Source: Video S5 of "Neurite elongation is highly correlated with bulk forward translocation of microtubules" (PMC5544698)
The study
The authors culture chick embryo dorsal root ganglion sensory neurons (and, in other movies, Aplysia bag cell neurons) on growth-promoting substrates. They track microtubules, docked mitochondria and other material along the neurite to ask how these relate to growth cone movement.

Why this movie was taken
It tests the role of microtubule assembly. One chick sensory neuron on laminin/poly-ornithine is filmed before and after bath addition of 1.6 µM nocodazole, a drug that suppresses microtubule dynamics; a '+ noc' label marks its presence. Top panel: phase contrast. Middle: fluorescence of MitoTracker-labelled mitochondria, used as markers of movement along the axon. Bottom: a kymograph of the mitochondrial signal for the whole recording (position across, time running down), already complete in the first frame, with an arrow at drug addition. Frames are 20 s apart; the printed clock (min:s) runs from 00:00 to 59:40, with the drug added after roughly 20 min. A scale bar is at bottom right; its length is not confirmed for this movie.

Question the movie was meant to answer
How do the growth cone and the docked mitochondria along the axon behave before and after microtubule assembly is disrupted?

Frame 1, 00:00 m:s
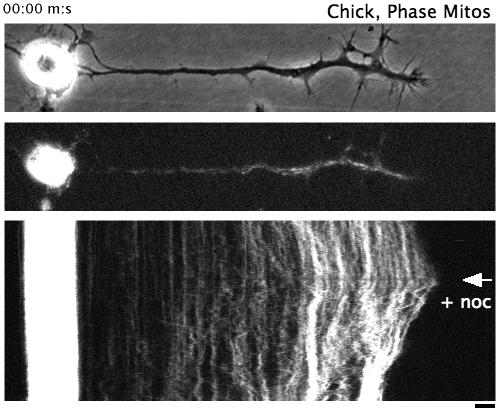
This chick sensory neuron is extending an axon from its rounded cell body across laminin, led by a growth cone. In growth cones generally, actin drives filopodial protrusion at the edge and, through adhesions to laminin, myosin II generates pulling tension. Microtubules fill the axon shaft and enter the growth cone's centre, serving as tracks for motors and as a framework that resists contraction. Many mitochondria are docked to this cytoskeleton, so their slow drift can report bulk movement of the axon, whereas fast runs reflect motor transport. Nocodazole will test whether forward movement depends on ongoing microtubule assembly; at this dose it may suppress dynamics while leaving many existing polymers intact.

At time zero, before the drug, the neuron looks healthy and set up for growth: filopodia splay from the tip, and spiky protrusions line the distal axon. Mitochondria are densest in the distal axon and stop just short of the filopodial fringe, as expected if they follow microtubules rather than peripheral actin. The pre-drug kymograph shows the distal mitochondrial front advancing and many distal tracks drifting forward with it, while tracks near the cell body stay nearly stationary. Growth here therefore probably involves stretching or forward translocation of the distal shaft, not only addition at the tip.

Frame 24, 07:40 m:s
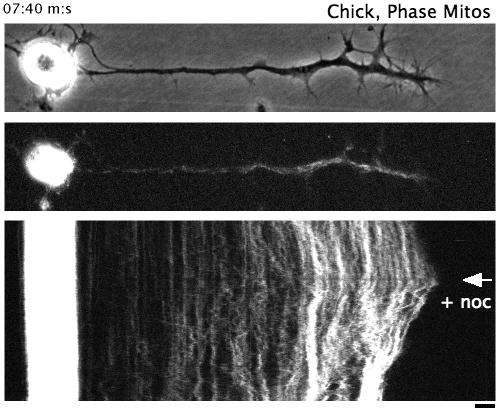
The axon is still elongating before the drug, and its mitochondria-containing core follows the growth cone. The tip advances by roughly half a scale-bar length and the distal mitochondrial front by about a third, so organelle-bearing axon is moving into new territory and this is more than filopodial probing. At the edge, filopodia repeatedly extend and withdraw while the growth cone changes from a splayed fringe to a more tapered tip, consistent with actin-based exploration and selective adhesion.

Farther back, the main side protrusions stay nearly in place, although long filopodia beneath the distal shaft shorten. Over the same period, distal kymograph tracks slant forward while those near the cell body remain almost vertical. The docked core is therefore probably translocating forward past some laterally attached sites, with the axon stretching between its slow proximal and faster distal regions. This supports the earlier bulk-movement reading, but mitochondria alone cannot separate microtubule sliding from polymer assembly at the tip.

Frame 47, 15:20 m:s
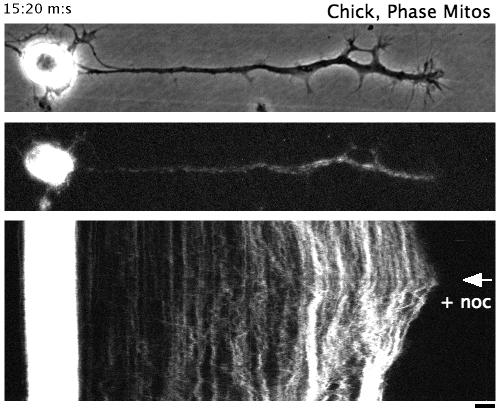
The axon is still elongating before the drug, and its organelle-bearing core now advances faster, while the region behind the growth cone consolidates into shaft. The distal mitochondrial front gains about two-thirds of a scale-bar length, roughly twice its previous gain, and the tip about half, so the core closes up behind the leading edge. The growth cone changes from a tapered tip into a compact fan of filopodia, so its shape fluctuates without forward movement reversing.

Just behind it, a thin process spanning from the upper side protrusion toward the growth cone draws in and disappears against the shaft, and many nearby filopodia shorten. This probably reflects actin withdrawal and local release of adhesion, with tension smoothing the axon's edge. The larger lower side protrusions hold their positions, so they are probably still attached to laminin.

Faint mitochondria lie within the looped upper protrusions and the bridge joining them, suggesting that microtubules extend into these side processes, though tubulin is not labelled. Ongoing advance is therefore the baseline against which nocodazole will be judged.

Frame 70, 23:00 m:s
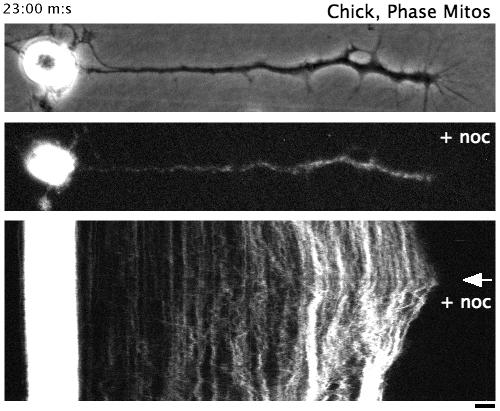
Within minutes of nocodazole, the axon stops elongating and turns from advance to retraction. Mitochondria at the distal front gain only about a fifth of a scale-bar length before the drug label appears at 19:00, peak at about 20:40, then lose roughly a third of a scale-bar length by 23:00. The kymograph puts the reversal just after the arrow. The tracks nearest the tip bend toward the cell body with the front, while those at the base of the distal, mitochondria-rich segment have not yet moved, so the docked core is probably being drawn back from its tip first.

The growth cone stays active, spreading a broad filopodial fringe at 20:20–21:40. By 23:00 this has given way to long, thin filopodia radiating from a blunter tip, and the upper side protrusions have shortened or thinned to threads. Actin and adhesion therefore still seem to work at the edge, while the core no longer follows.

Contraction probably now outweighs forward-directed forces: lost microtubule assembly may weaken the push, and in other cells nocodazole also activates RhoA and, through it, myosin II contractility [PMC2808253]. Mitochondria alone cannot separate these.

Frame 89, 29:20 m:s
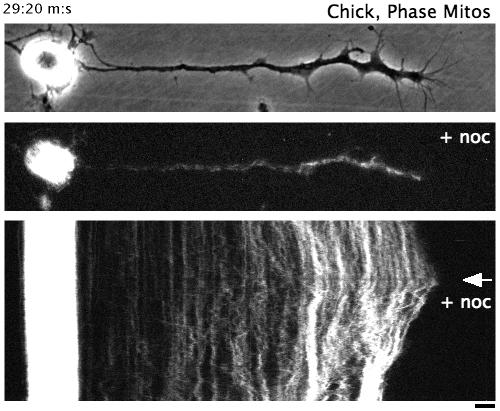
The distal axon is now retracting slowly while actin at its edge stays active. After a small loss to about 24:20 and a pause of about two minutes, the mitochondrial front moves back fairly steadily, by about half a scale-bar length in all by 29:20, and the growth cone body retreats with it. The rearward movement also spreads toward the cell body: the bright kymograph track at the base of the distal, mitochondria-rich segment, still in place at 23:00, shifts back by about a third of a scale-bar length between about 25:00 and 28:20, then steadies. The distal core is therefore probably pulled back in bulk, with its tip moving first and its base following a few minutes later.

The blunt tip regrows a broad fan of filopodia, and the side process beside the loop, thread-like at 23:00, thickens again, with mitochondrial signal at its base. Protrusion alone is thus not enough for advance here. Without normal microtubule assembly, actin-based contraction probably pulls the core back, while firmly attached side protrusions, such as the large lower one, may resist and keep retraction slow.

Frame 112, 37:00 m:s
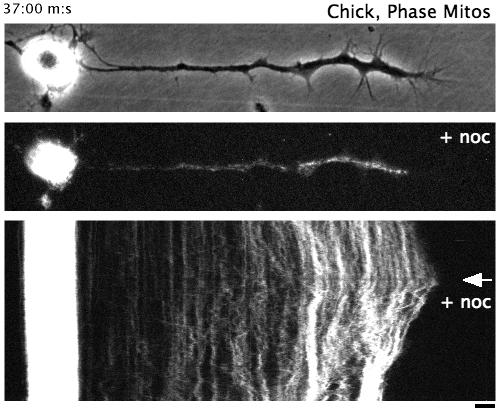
The distal axon keeps retracting under nocodazole, but now in a step rather than steadily. The mitochondrial front hardly moves until about 32:00, falls back mostly between then and 34:20, and slips only a little further by 37:00, for a total loss of roughly two-thirds of a scale-bar length. The bright kymograph track at the base of the distal segment stays nearly vertical, so the compaction is still confined to the distal axon.

Around the same step, the upper loop closes: its bridge is drawn down onto the shaft and merges with it by about 35:40. Actomyosin tension, with local loss of adhesion, probably both smooths the shaft and pulls back the core, although the timing doesn't show that one causes the other.

Actin protrusion persists. The growth cone tapers, yet its longest filopodia still reach about as far forward as before, and a forked process grows beneath the former loop. The large lower protrusion holds, consistent with its acting as an anchor.

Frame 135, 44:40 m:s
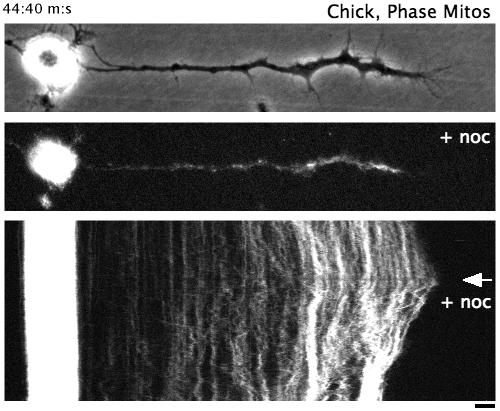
Nocodazole-treated distal axon is still retracting, but at a slow creep. The mitochondrial front loses only about a third of a scale-bar length, while the growth cone keeps throwing out thin, splayed filopodia whose tips change reach little. The core is therefore drawing back behind an edge that still grips and explores. The bright track at the base of the distal segment remains nearly vertical, and the large lower protrusion holds and extends a longer filopodium, so it probably still helps to anchor the axon.

Other attachments turn over. One limb of the forked process beneath the former loop first lengthens until about 41:00, then goes slack, curls and withdraws, leaving little by 43:20, as expected if its tip let go. From about 40:40, a dark particle near the tip of an upper filopodium is carried to the shaft, probably by filopodial retraction or retrograde actin flow, evidence that inward pulling persists.

Nearer the cell body, one shaft swelling slides back past a stationary side filopodium. The next large bend does not follow, so this is probably local movement of material rather than whole-axon retraction.

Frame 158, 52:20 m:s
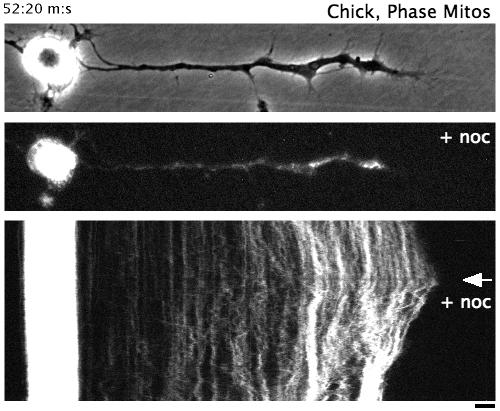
Nocodazole-treated distal axon is retracting faster again, with its organelle-bearing core collecting into a terminal clump. The mitochondrial front falls back fairly steadily by about three-quarters of a scale-bar length, twice the loss of the previous interval, and stops at about 51:20. Mitochondria behind the growth cone gather into a short, bright cluster in a thickened part of the shaft, while the bright track at the segment's base stays nearly vertical. Contraction probably compacts and bunches the core against slower-moving axon behind it. Mitochondria also begin to build up on the other side of the large lower protrusion, between it and the next bend toward the cell body, where the shaft widens.

The growth cone narrows to a pale taper with faint filopodia, so protrusion ahead of the core is weakening. Actin activity persists farther back: the next bend grows a filopodium that reaches a nearby dark object by about 48:40, and another on its opposite side that lengthens, then shortens. The large lower protrusion loses its long filopodium, but its broad base holds, so it probably remains anchored. A thin strand visible beneath the arched shaft from about 47:40 may be a taut membrane or actin tether.

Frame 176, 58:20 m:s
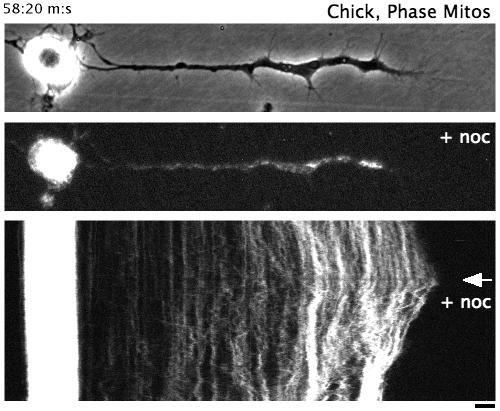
Under nocodazole, the distal axon has nearly stopped retracting, yet it hasn't resumed growth. The mitochondrial front stays within a small fraction of a scale-bar length of its 52:20 position, and the terminal cluster remains compact, matching the near-vertical front at the bottom of the kymograph. Contraction is now probably balanced by adhesion and by resistance from the already compacted core.

Material is still being redistributed behind the large lower protrusion. Mitochondria between it and the next bend become about a quarter brighter and the shaft there widens, while kymograph tracks near the bend slant forward by about half a scale-bar length. This could be pulling or transport toward an anchored site; the bend itself barely moves.

Actin at the edge is still active: the tapered growth cone keeps fine filopodia ahead of the stationary core, and the large lower protrusion regrows a filopodium that forks, consistent with it still anchoring the shaft. Elsewhere attachments are lost. The strand beneath the arched shaft draws up and merges with it by 54:20, and the filopodium that reached the dark object withdraws early in the interval without pulling the object toward the axon.

Rounded vacuoles become clearer in the thickened shaft. One appears beside the spot where a dark body on the shaft's edge disappears by 54:20, so uptake from the surface is possible, as is membrane internalised as the axon shortened. Protrusion without a following core again suggests that sustained advance needs microtubule assembly.

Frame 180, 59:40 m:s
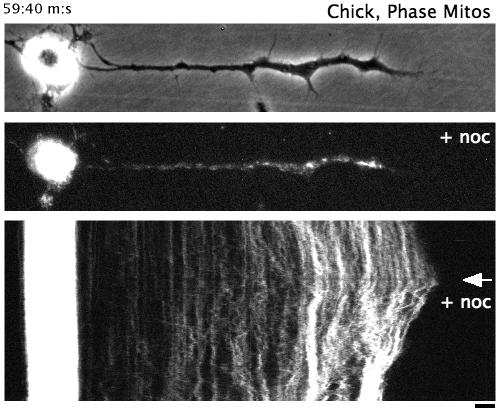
Under nocodazole the distal axon stays stalled to the end of the recording: its mitochondrial front and compact terminal cluster hold position within frame-to-frame variation. The tension pulling the core back is probably still matched by adhesion and by the resistance of the compacted shaft.

Actin at the edge continues to remodel. The fork on the large lower protrusion closes into a single tapering process while its base stays put, and the next bend toward the cell body sends its filopodium farther out. The growth cone's finest filopodia become harder to see, but a slight focus shift could contribute, and also explain the vacuoles' lower contrast.

Over the hour, the front advanced a little over one scale-bar length before the drug, then lost nearly three, ending behind its starting point, while mitochondria near the cell body moved little. Sustained advance of the docked core therefore appears to depend on microtubule assembly. This one neuron, without tubulin label or washout, cannot separate lost pushing from increased contractility.

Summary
This chick sensory axon combines adhesive actin protrusion with a docked, mitochondria-bearing core, thought to rest on microtubules that serve as tracks and resist contraction. From 00:00 to 15:20 the growth cone and core advanced together, the core faster after 07:40; before reversal, the mitochondrial front gained a little over one scale-bar length. Distal mitochondria drifted forward while those near the cell body hardly moved, so distal shaft probably stretched or translocated.

The nocodazole label appeared at 19:00. The front peaked at about 20:40 and had lost a third of a scale-bar length by 23:00. The base of the distal, mitochondria-rich segment followed only between about 25:00 and 28:20, by a similar amount, then held. Retraction at the tip was uneven: a step between about 32:00 and 34:20, a slow creep to 44:40, faster loss to about 51:20, then a near-stall to 59:40. The front lost nearly three scale-bar lengths overall. Shortening was confined mainly to the distal axon, where mitochondria bunched into a terminal cluster, while a broad lower protrusion held as a probable anchor. Late in the recording mitochondria also gathered on the cell-body side of that anchor, and the shaft thickened there. Filopodia kept forming throughout, so actin-based protrusion outlasted forward movement of the core.

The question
Before the drug, growth cone and distal docked mitochondria advanced together (00:00, 07:40, 15:20). Afterwards, the distal docked mitochondria moved back, starting at the tip (23:00) and spreading to the whole distal segment (29:20); the tip kept retreating (37:00, 52:20), then stalled (59:40), while mitochondria near the cell body changed little. The growth cone body retreated and tapered, although its filopodia kept reaching forward.

The movie answers clearly how this neuron behaved, with the kymograph placing the reversal just after the arrow. It only partly answers why. Advance appears to need microtubule assembly, but one cell without tubulin label, vehicle control or washout cannot separate lost pushing from increased contractility.

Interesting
1. The growth cone uncouples from the core. The mitochondria-poor tip is short at 15:20 but much longer at 37:00 and still long at 59:40. Microtubules may have withdrawn from an edge that remains adherent. The gap is clear; its cause is uncertain. Imaging tubulin and actin together, with and without blebbistatin, would test this.

2. Protrusion appears to shift toward the shaft. By 52:20 the next bend toward the cell body bears long filopodia while those at the growth cone fade. Local microtubule loss might free signals that promote actin assembly. Confidence is low to moderate, because focus and chance contribute. Counting filopodia per length in many treated and vehicle-treated axons, with Rho-family activity sensors, would test it.

3. Some mitochondria may still ride motors. Just after the arrow, thin kymograph lines slant toward the cell body several times faster than the retreating front, at roughly a scale-bar length in three minutes. Usable tracks may therefore survive this dose, although this is slow for a motor run and coupling to rearward actin flow could also produce it. Confidence is low to moderate; faster imaging with dynein inhibition and a microtubule label would test it.

